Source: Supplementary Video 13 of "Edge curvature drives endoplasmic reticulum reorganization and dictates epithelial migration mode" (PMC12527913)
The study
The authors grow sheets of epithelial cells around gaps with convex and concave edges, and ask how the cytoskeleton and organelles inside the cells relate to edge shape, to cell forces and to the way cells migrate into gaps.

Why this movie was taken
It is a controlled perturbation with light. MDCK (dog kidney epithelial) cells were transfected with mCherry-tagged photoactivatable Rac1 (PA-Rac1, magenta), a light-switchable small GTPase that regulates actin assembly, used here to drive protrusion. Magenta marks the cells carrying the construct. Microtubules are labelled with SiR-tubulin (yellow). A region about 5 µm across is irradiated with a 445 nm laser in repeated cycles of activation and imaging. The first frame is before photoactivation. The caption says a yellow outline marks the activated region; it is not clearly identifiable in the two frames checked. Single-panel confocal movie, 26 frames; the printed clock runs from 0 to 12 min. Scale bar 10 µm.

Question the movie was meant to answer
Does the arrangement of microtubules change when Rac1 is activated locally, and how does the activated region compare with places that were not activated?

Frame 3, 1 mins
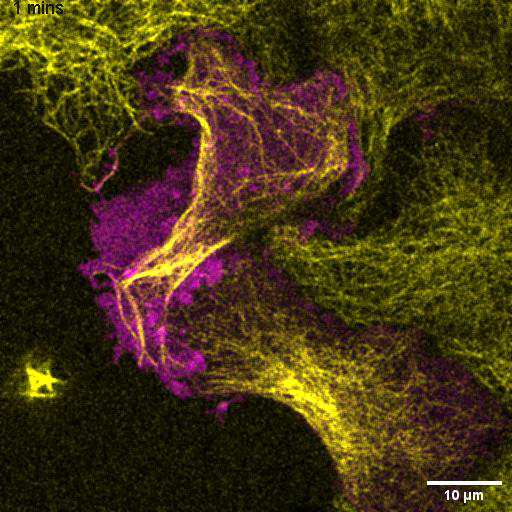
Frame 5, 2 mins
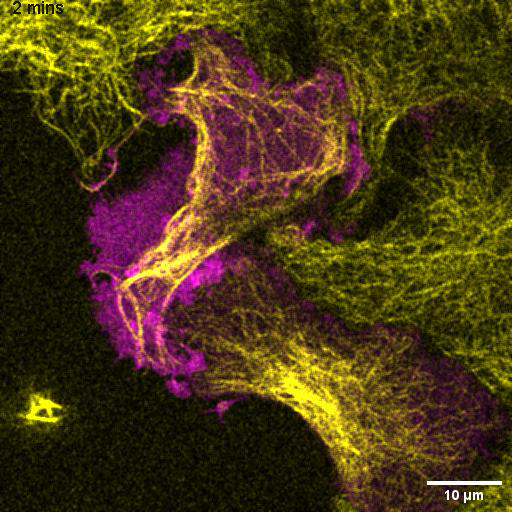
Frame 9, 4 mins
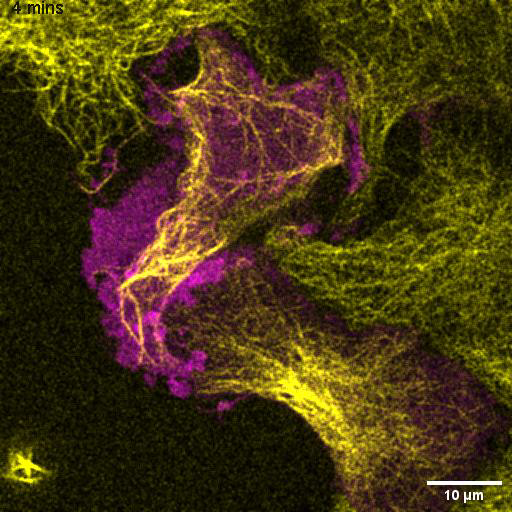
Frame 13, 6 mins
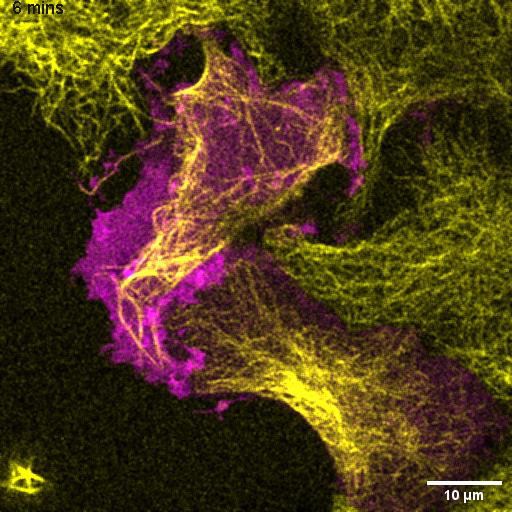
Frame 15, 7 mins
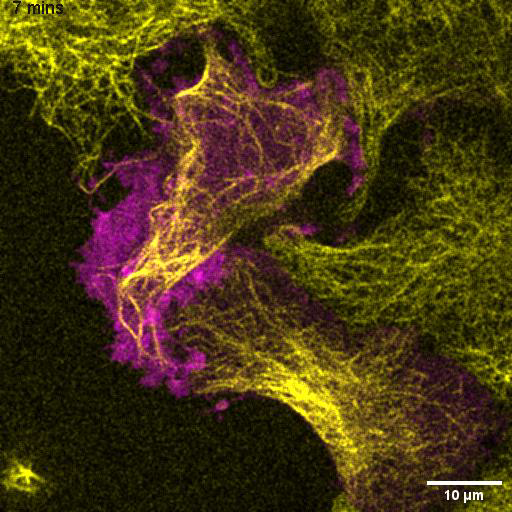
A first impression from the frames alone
A taut microtubule cable buckles into a crossed, looped mesh while its strands stay continuous. Seen: the compact SiR-tubulin cable splits into strands that bow, kink and cross within about 2-4 min. A loop at the lamella base persists and sharpens from about frame 6 to frame 19, and the cable is a diffuse mesh by frame 19. Known: microtubules buckle when compressed or when lateral support is lost, and active Rac1 can oppose actomyosin contractility. Inference: the edge bundle is held mechanically, and Rac1 releases it rather than depolymerising it. Growth against a barrier, or inward sliding by motors, could also make the loops.

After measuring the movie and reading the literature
Microtubule cable takes shorter path and buckles
In the one cell filmed, after the protrusion switch Rac1 was activated beside an inward-curved edge, the tight cable of microtubules there slid forward onto a shorter path and crumpled into bends and a loop; what caused this was not tested.

What cannot be said comes first. This is one cell in one movie, with one frame before activation, no actin, myosin or EB3 channel, and no light-only or inactive PA-Rac1 control. Whether Rac1 caused the change, and by what mechanism, is untested.

What is seen: a compact cable of microtubules along the concave edge splits within about two minutes into strands that bow, kink and cross. Both of the two outer bows measured rise from about zero to 0.9-1.0 um by frame 5, and one becomes a loop that can be followed for about six minutes. Edge alignment falls from about 0.9 to about 0.3, while a bundle in the neighbour does not change; dimming does not imitate this. Continuity was followed for one strand only, so the first reader's wording is too wide.

The shape suggests slack. The cable's course shortens from about 30 to 26 um as its middle slides 4-5 um outward, and the bows appear at the same time. I first wrote that the ends barely move; in fact they approach by about 1.3 um. That is late, however: by frame 5 the chord has lost only about 0.2 um, whereas the course has lost about 1 um. Flattening of the arc therefore leads, and end approach adds to it.

Evidence on the cause is divided. In one band the lamella already lay 12 um ahead and hardly moved while the cable advanced, as release would predict; in the band above, membrane and cable advance together. The waist moves first, although the loop is at or outside the drawn circle. The rear also moves and a gap opens behind. Whole-cell tubulin is constant only to about 10%, too loose to rule out added length. Blebbistatin raises lamellipodia at concave edges, which fits contractile holding, but patterned fibroblasts keep edge-parallel microtubules without actin. I put release at 45%.

The source paper shows this same cell in Fig. 3e and says that bundles 'opened up and grew perpendicularly'. Opening is supported. Steep orientations do increase, from 0.02 to 0.21 in the cable and to 0.35 just ahead of it, where random would be 0.33, and more tubulin enters the lamella. So the paper's phrase is partly supported, and perpendicular is not dominant. Cellular microtubule buckling is known. What is new is a measurement of shape and a testable slack hypothesis, in one cell.

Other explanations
1) Push by the cell body or approach of the ends (about 20%; may add to release). For: rear moves 1.8 um, a gap opens and rear bundles align (0.34 to 0.74); the chord loses 1.3 um. Against: interior moves only 1.2 um, and at f5 the chord has lost about 0.2 um when both bows are already 0.9-1.0 um.
2) New growth or turnover (about 15%). For: tubulin occupancy 20-50 px ahead of the cable rises from 0.04 to 0.13 (0.16 at f23), and steep angles increase; the mass limit is loose. Against: bows arise within about 2 min from the cable's own outline. SiR-tubulin is taxane-based and can damp turnover (established knowledge).
3) Light effect, spontaneous protrusion or motion already under way (about 15%). A lamella is present in frame 1 and there is one pre-activation frame; the neighbour was not irradiated, so it is no light control. Not excluded.
4) Motor-driven sliding (about 5%). Loops fit; not tested.
5) Bulk depolymerisation or a display artefact: not supported; local loss in the upper cable after f15 is mixed with its leaving the box.

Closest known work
Nearest: PMC12527913 (source, opened): same cell, bundle opening already reported and shown. Left as new: the shape measurements only (course shortening, two bows, one loop) and the slack hypothesis.
PMC3404095 (opened): constitutively active Rac1 gives microtubules PARALLEL to the edge in U2-OS lamellipodia; long-term expression, opposite end state.
PMC3187798 (opened): microtubules buckle in cells, e.g. after thrombin contraction; same mechanics, different trigger.
PMC11697242 (opened): edge-parallel alignment unaffected by actin or vimentin perturbation in patterned fibroblasts; counts against a simple actin holder, though not acute and not concave.
PMC10482382 (opened, passages): actin cables at concave MDCK edges; no microtubule passage found.
PMC8042924 (abstract only): PA-Rac1 ruffles.
From memory, not opened: growth-cone work on myosin II arcs compressing microtubule bundles.

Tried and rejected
Corrected on re-check: 'ends barely move' (they approach by 1.3 um), 'tubulin flat within 3%' (limit is about 10%), 'perpendicular growth little supported' (the narrow band missed the strip ahead of the cable).
Bundle width by horizontal profiles changed only weakly, 8-9 px to about 10-11 px, as the cable left the window. Fixed-box tubulin mean misled for the same reason (rises to 1.34, then falls to 0.59). First patch tracker failed, replaced. Blue-channel drift estimates jumped by 2-4 px and were not used. Rear-gap trace too noisy. Early outer-strip angle fractions rest on few pixels (n=122-217) and are weak.

